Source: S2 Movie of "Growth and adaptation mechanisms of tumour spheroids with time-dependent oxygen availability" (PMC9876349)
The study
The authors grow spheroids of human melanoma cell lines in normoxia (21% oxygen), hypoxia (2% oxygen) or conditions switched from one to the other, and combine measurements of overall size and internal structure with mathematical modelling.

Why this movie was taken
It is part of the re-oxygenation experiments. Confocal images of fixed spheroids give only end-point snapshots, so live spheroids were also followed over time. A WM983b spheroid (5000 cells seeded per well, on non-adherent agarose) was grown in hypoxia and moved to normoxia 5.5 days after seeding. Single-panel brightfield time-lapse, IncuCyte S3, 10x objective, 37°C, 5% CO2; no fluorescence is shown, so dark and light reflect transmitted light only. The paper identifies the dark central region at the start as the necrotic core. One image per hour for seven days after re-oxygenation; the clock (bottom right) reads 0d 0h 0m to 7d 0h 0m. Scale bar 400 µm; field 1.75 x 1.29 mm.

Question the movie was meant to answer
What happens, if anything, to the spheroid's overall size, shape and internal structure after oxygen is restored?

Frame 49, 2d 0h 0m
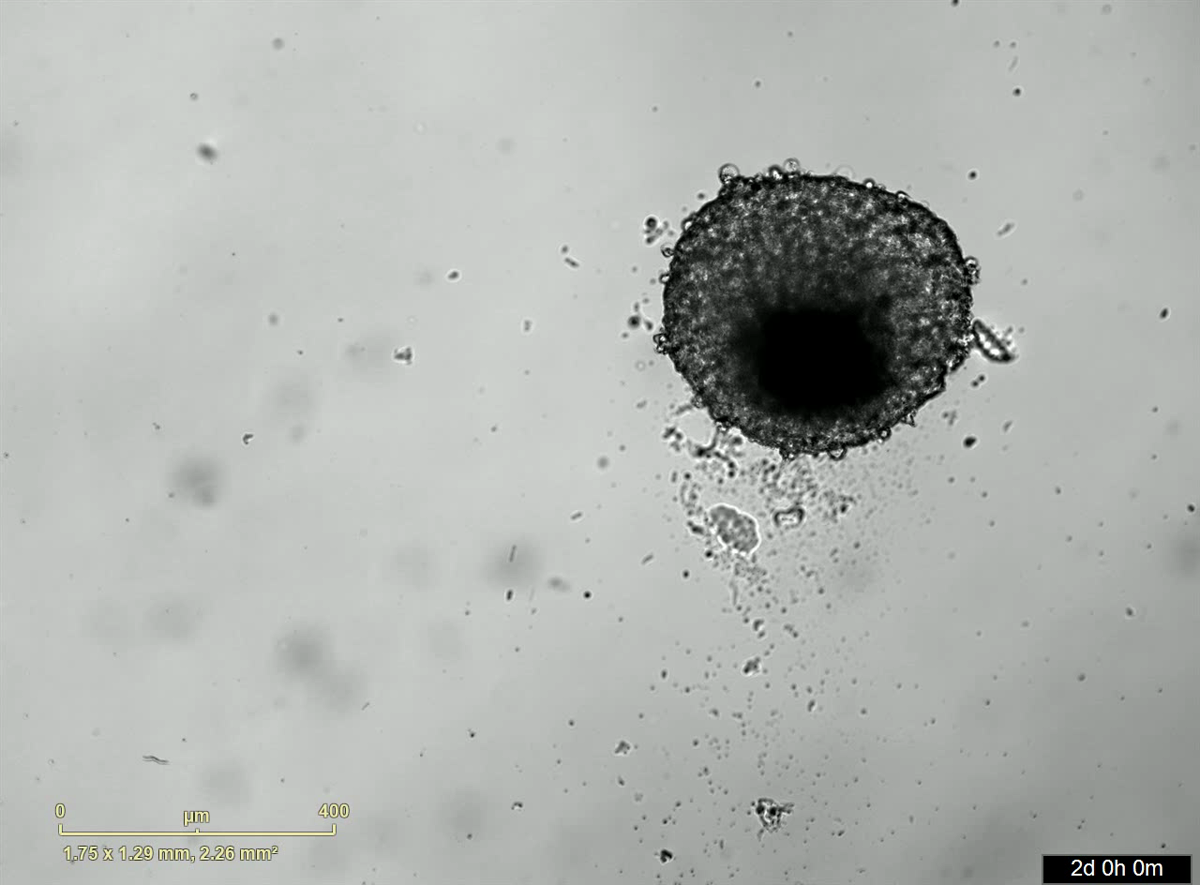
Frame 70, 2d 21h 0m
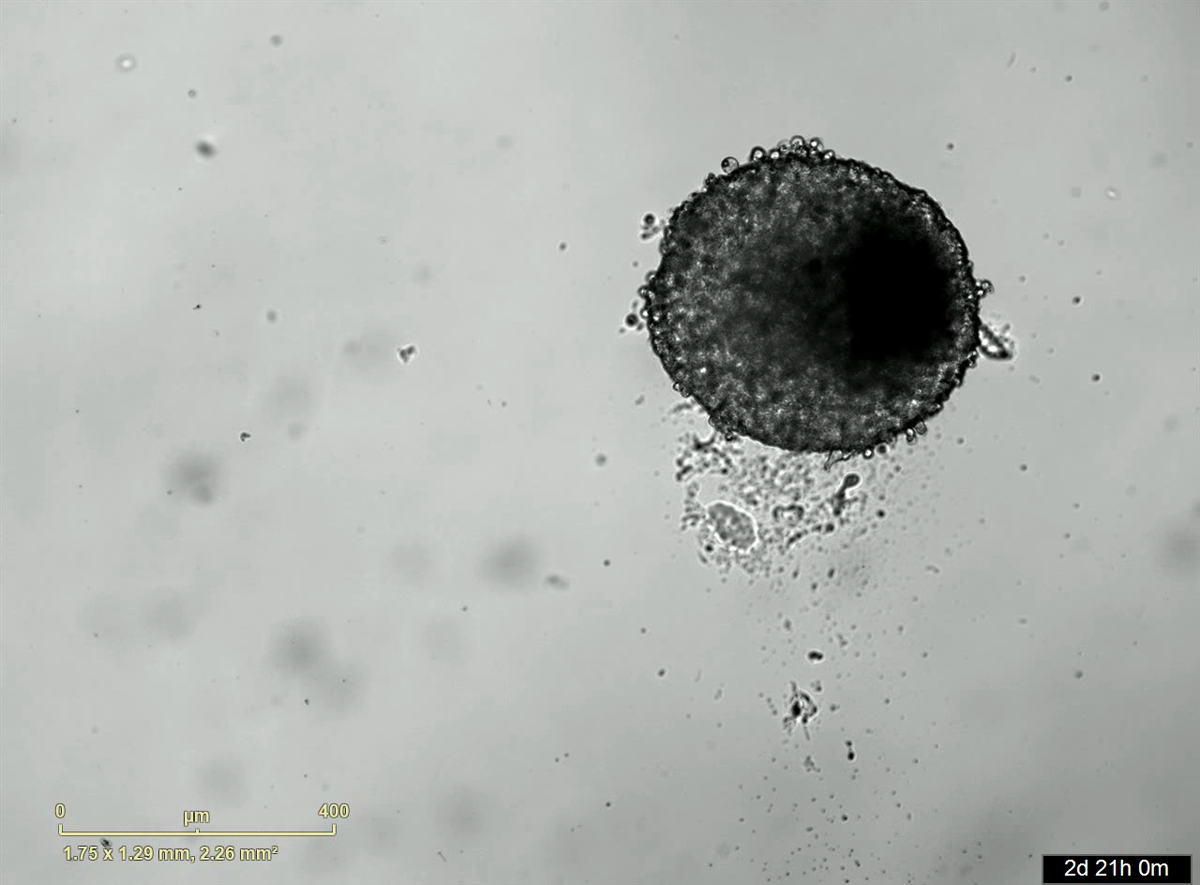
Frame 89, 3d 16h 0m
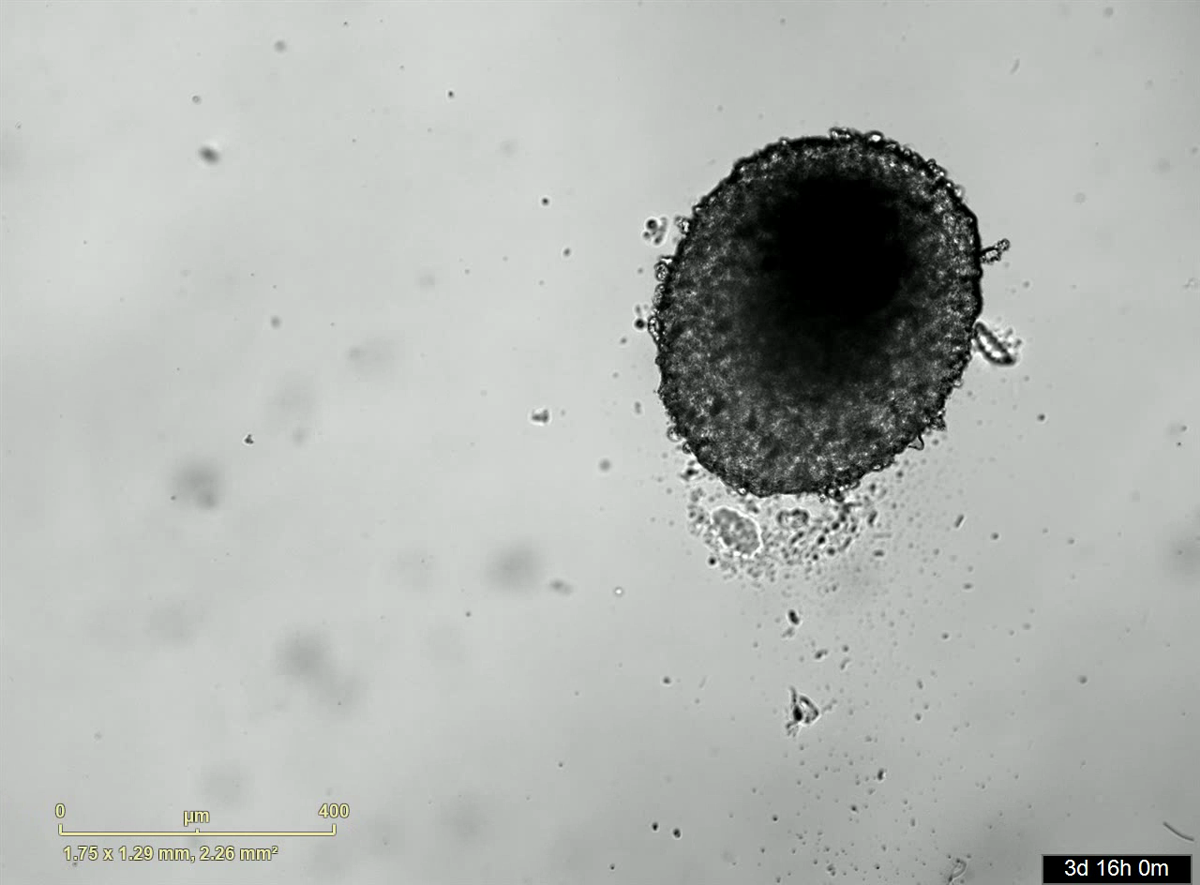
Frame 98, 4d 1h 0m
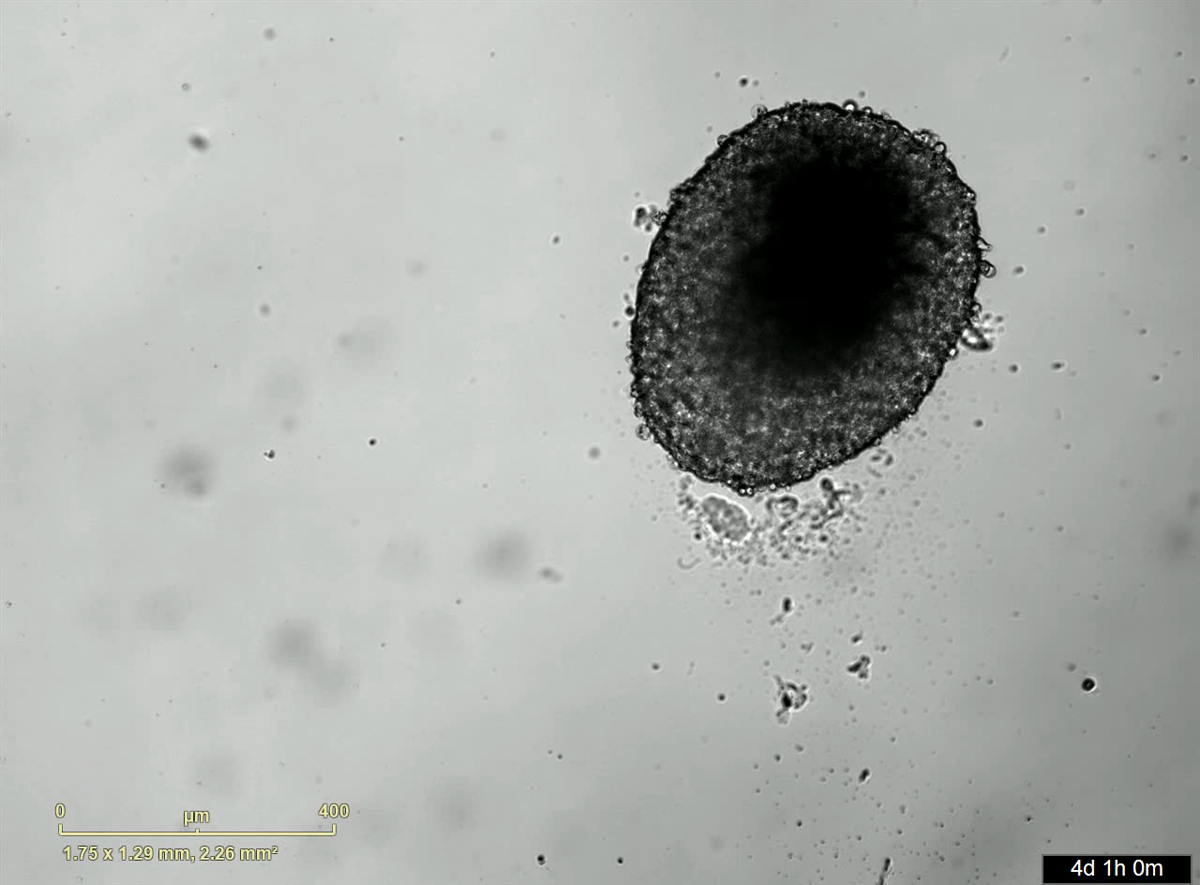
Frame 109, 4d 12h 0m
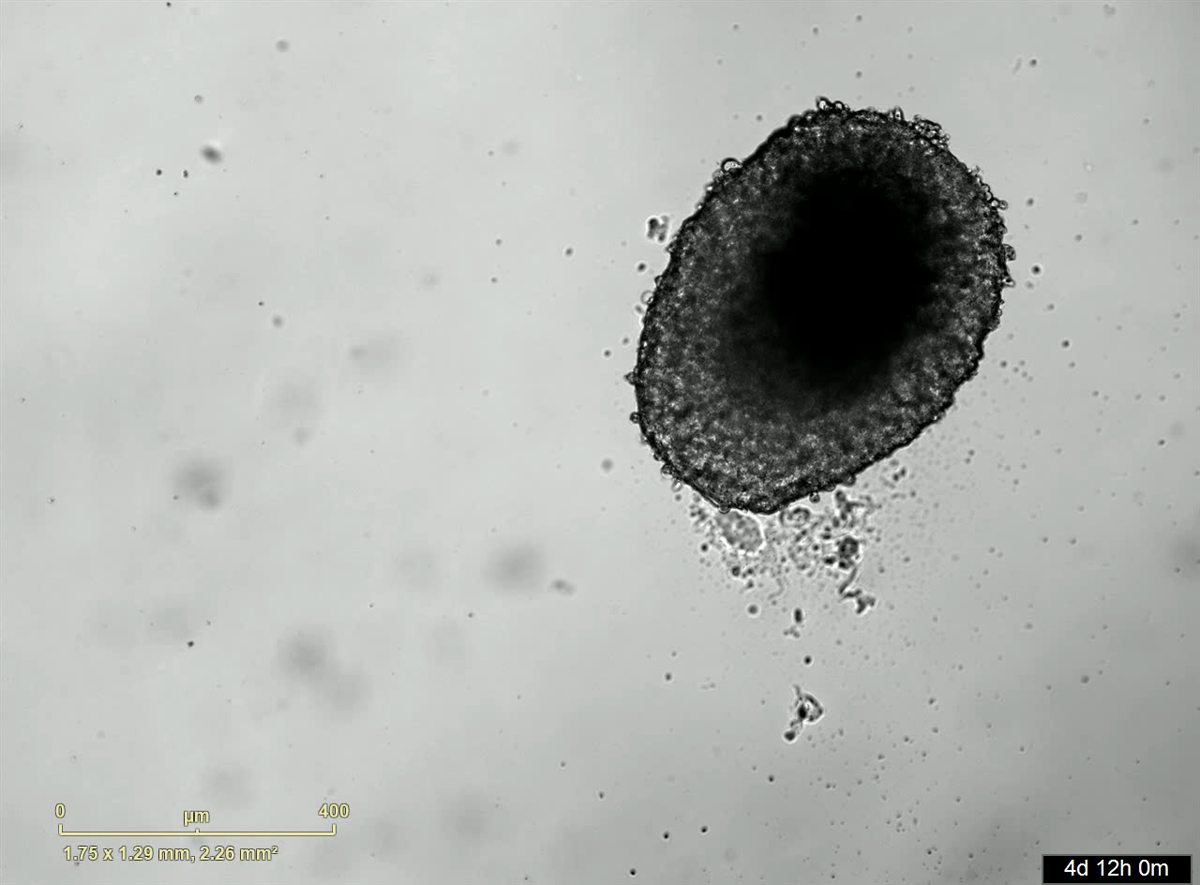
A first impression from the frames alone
A second dark zone appears at the spheroid's centre while the old core is still a separate body near the edge. Seen: from about 2d 14h a diffuse darkening appears near the spheroid's centre, beside the sharply bounded old core. It deepens and joins the old core by 4d 1h, leaving a notch between the two parts on one flank. Established: necrosis in spheroids forms where supply is poorest, which is the geometric centre. Inference: displacing the old core refilled the centre with living tissue, which then outgrew its supply and died again. The spheroid would then hold two necrotic generations of different age, which a one-core concentric model cannot represent. An end-point section taken at 7d might read as one core. Greater depth could also darken the centre, but transmission fell much faster than width rose.

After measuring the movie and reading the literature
New dark centre forms beside displaced dead core
After oxygen is restored, one tumour ball's old dead core drifts to the side and, from about two and a half days, the re-filled middle darkens again and joins it, which the source paper already reports as new dead matter forming at the centre.

What could not be tested comes first. No stain for death, hypoxia or cell age was used in this movie, and the spheroid's height was not measured. The test for a separate second dark minimum was run and failed: in projection the new zone is a shoulder on the old core.

What is seen is clear, in one spheroid of one movie. The dark core of this WM983b spheroid leaves the middle and lies 75-78 pixels off centre by frames 65-73. The middle clears, then darkens again: from 23 grey levels at frame 61 to 4 at frame 81 and 0 at frame 97. Contours show a grey lobe over the geometric centre, with a notch against the sharp old core.

Two controls were added. With the core and its near halo excluded, deep tissue rises in optical density from 1.50 at frame 61 to 2.19 at frame 89, while tissue nearer the edge stays almost flat and the minor axis grows about 6%. And between frames 61 and 73 the darkening is directional: 1.78 to 2.74 on the core's central side, 1.55 to 1.75 on its lateral sides, while the core's own black area does not change. This argues against simple thickening and against simple swelling of the old core. Later frames do not separate these, since the core mask then absorbs the lobe.

The best explanation, at about 80%, is renewed central necrosis or the hypoxia that precedes it. One confocal spheroid in the paper supports this: at day 6, after re-oxygenation at day 4, a round eccentric void sits beside a separate pimonidazole-positive ring near the centre. That is another spheroid and switch time, and it marks hypoxia, not death.

Repetition is limited. Neither other movie shows the side-by-side arrangement. In S3 a dark centre re-forms after core material leaves; in the smaller S1 none has formed by three days. Among eight printed spheroids of the same condition, one is clearly two-lobed by eye.

The source paper already reports this event. Its text says that necrotic matter forms at the centre and "appears to merge with the necrotic matter located closer to the periphery", and that these spheroids are not fitted with its symmetric model. Its schematics draw only one enlarging disc. The nearest other paper opened, PMC7455028, models ordinary central necrosis. What is left is a time course, two controls and explicit wording about two ages, so the interest is low.

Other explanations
1. Old core spreads or softens toward the centre (about 10%). For: the lobe touches the core, no separate minimum; core area rises from 8,981 px (frame 73) to 16,737 px (97); Figs 1l and 5n draw one enlarging disc. Against: core area was constant from frame 61 to 73, when most of the central-side darkening happened; Fig 5j shows a separate ring. A leak of faint debris without shrinking the black area is not excluded.
2. Greater depth alone (about 7%). For: height unmeasured, major axis grows 320 to 414 px, S1 dims slightly when larger. Against: minor axis rises 6%, deep OD about 40%, shallower OD barely. Strong vertical growth at the centre only would be needed.
3. Rolling changes projection (about 2%). For: the core jumps between frames 44 and 53. Against: a steady rise over more than 24 h.
4. Illumination or display (<1%): background and shallow tissue are stable.

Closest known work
PMC9876349 (source paper; opened): same movie, event and reading. Left over: an intensity time course, core-excluded and directional controls, and the explicit wording of two ages.
PMC7455028 (opened): models central necrosis where nutrients fail and cell flow from rim to core; no displaced or second core in the passages read.
PMC2001405 and PMC2001348 (search abstracts only): oxygen and glucose supply set spheroid growth, necrosis and viability; no displaced or repeated core.
Five searches found no other displaced core with a second central one; that is a limited search.

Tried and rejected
A check printed nothing; replaced by a check. The search for an isolated central minimum failed: the dark minima belong to the old core and the rest are edge texture. The a check depth bins let in the core's halo, so a check repeats them with the core excluded; the effect is smaller but stays. S1 is a weak depth control: its expelled core stays in the mask and it reaches only 135 px from the edge, against 149-160 px. Fig E thumbnails were enlarged but are too coarse to measure.

